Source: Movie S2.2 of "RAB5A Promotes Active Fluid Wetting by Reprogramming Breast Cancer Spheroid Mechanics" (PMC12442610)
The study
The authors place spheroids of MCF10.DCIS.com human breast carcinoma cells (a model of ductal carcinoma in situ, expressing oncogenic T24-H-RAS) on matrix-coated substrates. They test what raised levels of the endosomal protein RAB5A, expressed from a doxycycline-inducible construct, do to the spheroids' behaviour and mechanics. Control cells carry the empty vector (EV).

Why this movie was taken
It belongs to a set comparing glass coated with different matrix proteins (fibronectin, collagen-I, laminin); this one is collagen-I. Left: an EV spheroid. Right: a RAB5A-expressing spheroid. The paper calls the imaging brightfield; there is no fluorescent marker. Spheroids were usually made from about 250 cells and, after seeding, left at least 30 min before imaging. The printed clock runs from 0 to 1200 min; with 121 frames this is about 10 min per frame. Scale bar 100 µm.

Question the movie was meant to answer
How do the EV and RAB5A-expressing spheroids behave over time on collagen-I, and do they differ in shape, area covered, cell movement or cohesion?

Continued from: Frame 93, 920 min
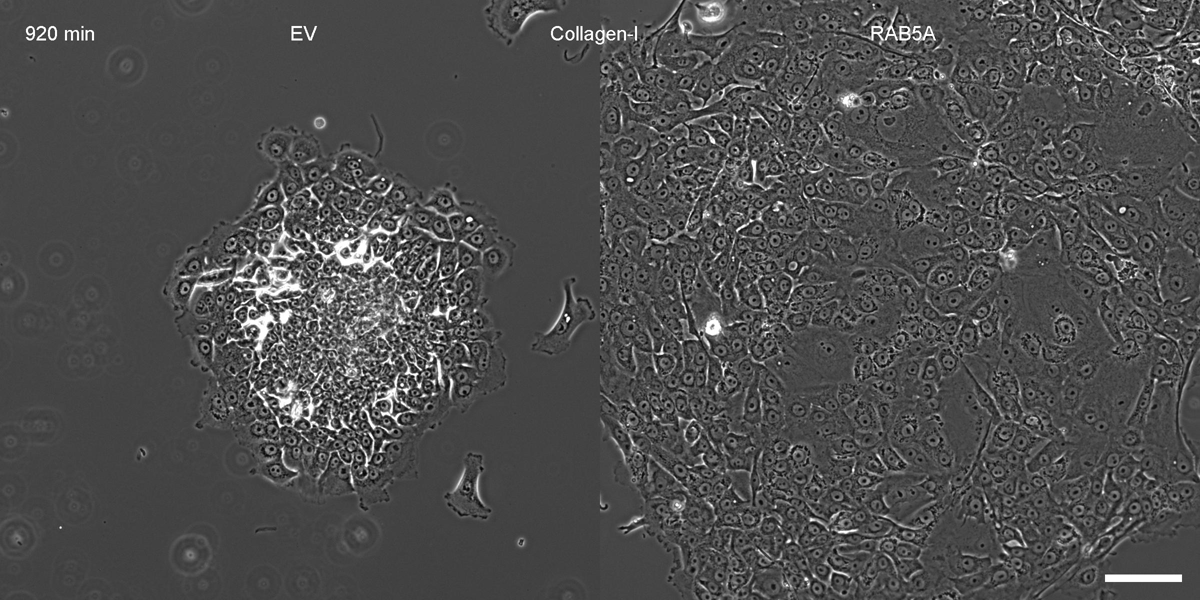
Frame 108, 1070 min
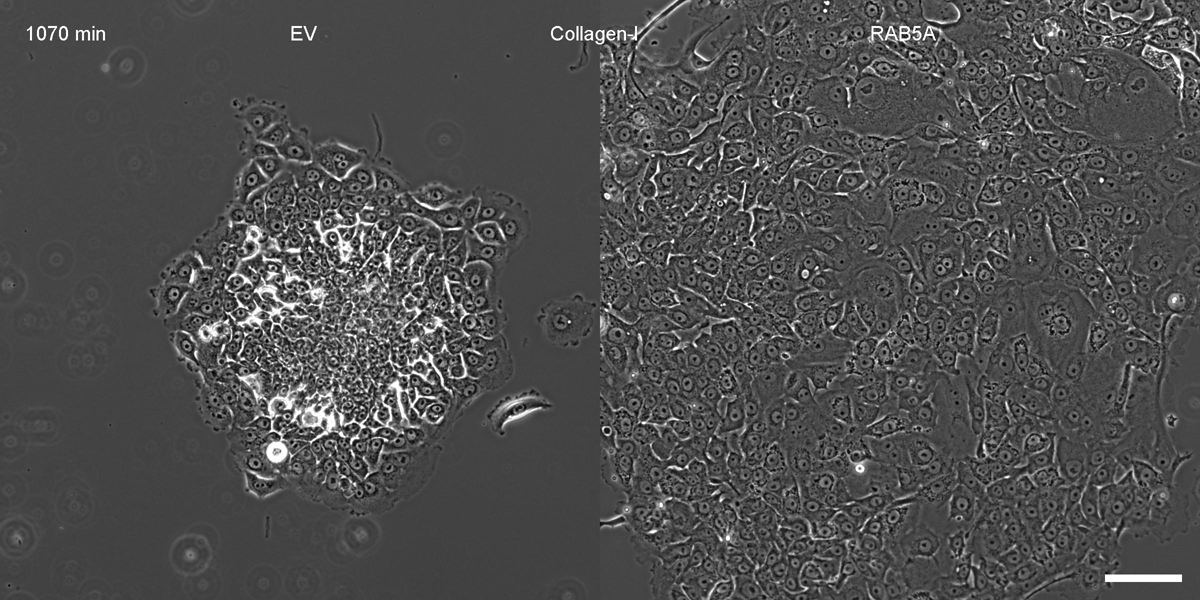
The EV rim is now moving outward as small groups rather than shedding: I see no new escape. On its upper border a front cell leads others out in a short finger, still in contact behind it, while a broad lamella occupies the lower flank. The footprint widens only about 30-40 µm, and radially stretched cells persist around the hazy core, so inner layers still yield slowly. The bright round object over the lower rim at 1070 min appears in that frame alone and covers spread cells, so it is a loose body rather than a cell rounding for mitosis.

The escapees diverge. One reverses around 1000 min, polarises into a crescent and crawls back at about 1.6 µm/min; the vesicle-bearing cell stays put and loses its polarity, spreading into a disc.

The RAB5A sheet advances about 0.2 µm/min at its lower border nearest EV, but its opposite open flank pulls back by roughly 20 µm along a taut, elongated strand, suggesting that border tension there now outweighs traction. Ridged, elongated cells give way to polygonal ones, consistent with continued rearrangement. Another taut strand bounds a small opening at one upper corner, probably also marking local tension. One bright body jumps about 100 µm in 20 min, too fast for crawling, so it is loose.

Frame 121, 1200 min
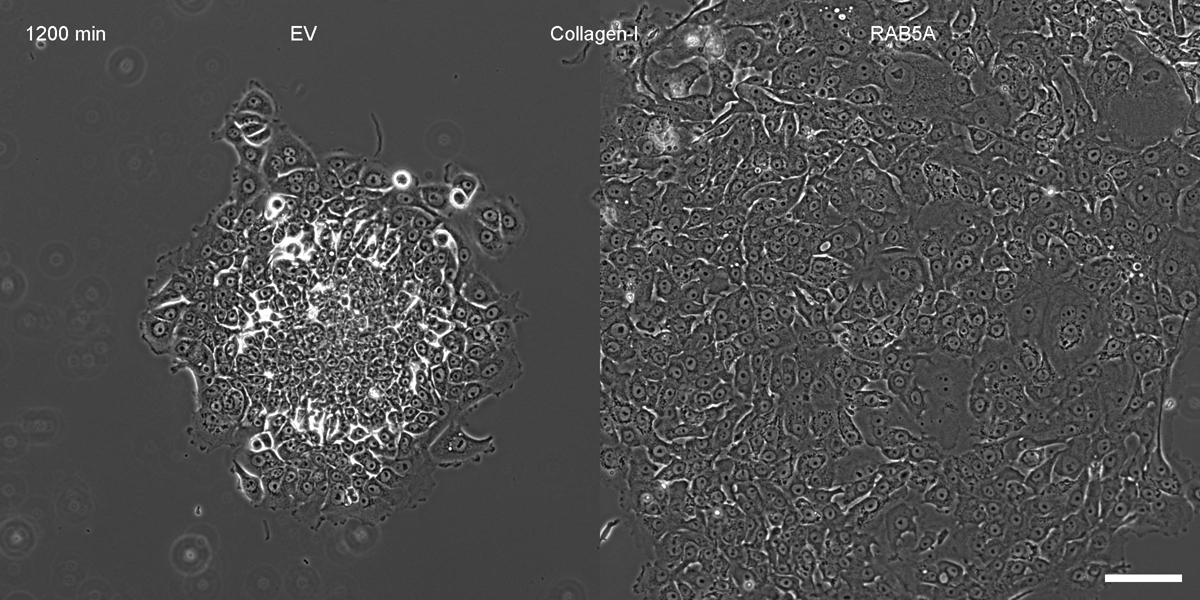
EV cells are now dividing around the rim, adding cells where the tissue can spread. Near the lower rim one cell rounds by 1090 min, separates its chromosomes around 1100 and leaves two daughters by 1120; a neighbour follows at 1120-1140. A larger cell on the lower flank rounds by 1110, elongates at 1160 and respreads by 1200, while one beside it splits at 1180. In the upper finger, a cell rounds by 1160 min, splits by 1180 and reflattens as two daughters by 1200, and others round along the upper border. Mitotic rounding leaves the finger connected, yet the footprint widens only about 10-40 µm and the hazy core persists, so division does not overcome slow yielding.

The crescent escapee crawls back at about 1.4 µm/min, touches the rim by 1110 min and stays beside it to the end, reviving reversible detachment, although a junction isn't proven. The disc-shaped escapee leaves the field.

The RAB5A sheet stays confluent while its cells rearrange, and it covers most of the opening at the upper corner; the taut strand on its open flank persists. Overall, RAB5A accompanies rapid, mostly cohesive wetting, EV slow yielding with repeated cell escape; one spheroid each can't establish cause.

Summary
Spreading pits integrin grip and lamellipodial traction against the cohesion, cortical tension and internal resistance that keep a spheroid round. Both spheroids began attached to collagen-I with thick cores and thin skirts. The RAB5A tissue wetted the substrate quickly: its footprint grew from about 190 to 280-290 µm by 40 min and 450 µm by 150 min, too fast for division to explain. The core wall was gone by about 120 min as deeper cells joined the basal layer behind a continuous border of elongated cells. By 470 min the sheet was near-monolayer and outgrew the field; it then slowed but kept rearranging. One border cell tore away at 600-620 min and was free by 650. Late on, one open flank pulled back slightly along a taut strand.

EV cells yielded slowly. The core wall fragmented at 300-320 min, and three cells left the rim, free by about 360, 550 and 870 min, crawling at 1-2 µm/min. Later, short fingers advanced. One rim cell divided at 480-490 min and several more at 1090-1200 min, yet a hazy core, probably still multilayered, remained at the end. Weak motility therefore doesn't explain EV's slowness; core resistance probably does. In the paper's traction movie on soft PDMS, EV edges pull at least as hard as RAB5A's, which fits.

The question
They differ in all four respects, cohesion least absolutely. RAB5A flattens into a broad sheet, while EV remains a dome with an irregular rim. EV's final width, roughly 500 µm, is one RAB5A reached by about 150-230 min (compare 0, 150 and 470 min). RAB5A cells move collectively and keep rearranging; EV's mass yields slowly while single cells leave (770 min). RAB5A's border mostly stretches without breaking, but it too lost one cell within the field (620 min).

The movie answers descriptively but only partly for cause: there is one spheroid each, starting attachment differed, and RAB5A's final area and later escapes are unmeasurable because it leaves the field and meets neighbouring tissue. The companion fibronectin movie shows the same contrast; on laminin the RAB5A spheroids stay round until about 770 min before spreading, so the head start depends on matrix. Forces and junctions aren't shown here.

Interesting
1. Elongated cells form a taut border around the RAB5A sheet (150 min), with lamellipodia ahead. A shared actomyosin cable might hold the sheet together while it flows. The arrangement is clear; the cable is moderately likely, and one cell still broke out through it. Test: image myosin and E-cadherin live, then laser-cut the border and measure recoil and escape.

2. EV escapees repeatedly leave from one flank, and some return to the rim; one was linked to it for about an hour (780-840 min) but left again, another stayed to the end. Detachment may be reversible, or returns may be chance turning. Confidence is low for re-adhesion. Test: track many escapees with labelled E-cadherin, and map collagen density at exit sites.

3. Some RAB5A cells become very large and flat, a few with large nuclei (from 230 min, clearest at 770 and 1200 min). They may simply be stretched, or polyploid from failed division. Size is clear, cause uncertain. Test: label nuclei and membranes, measure DNA content and cell volume, and trace lineages, comparing EV at equal density.

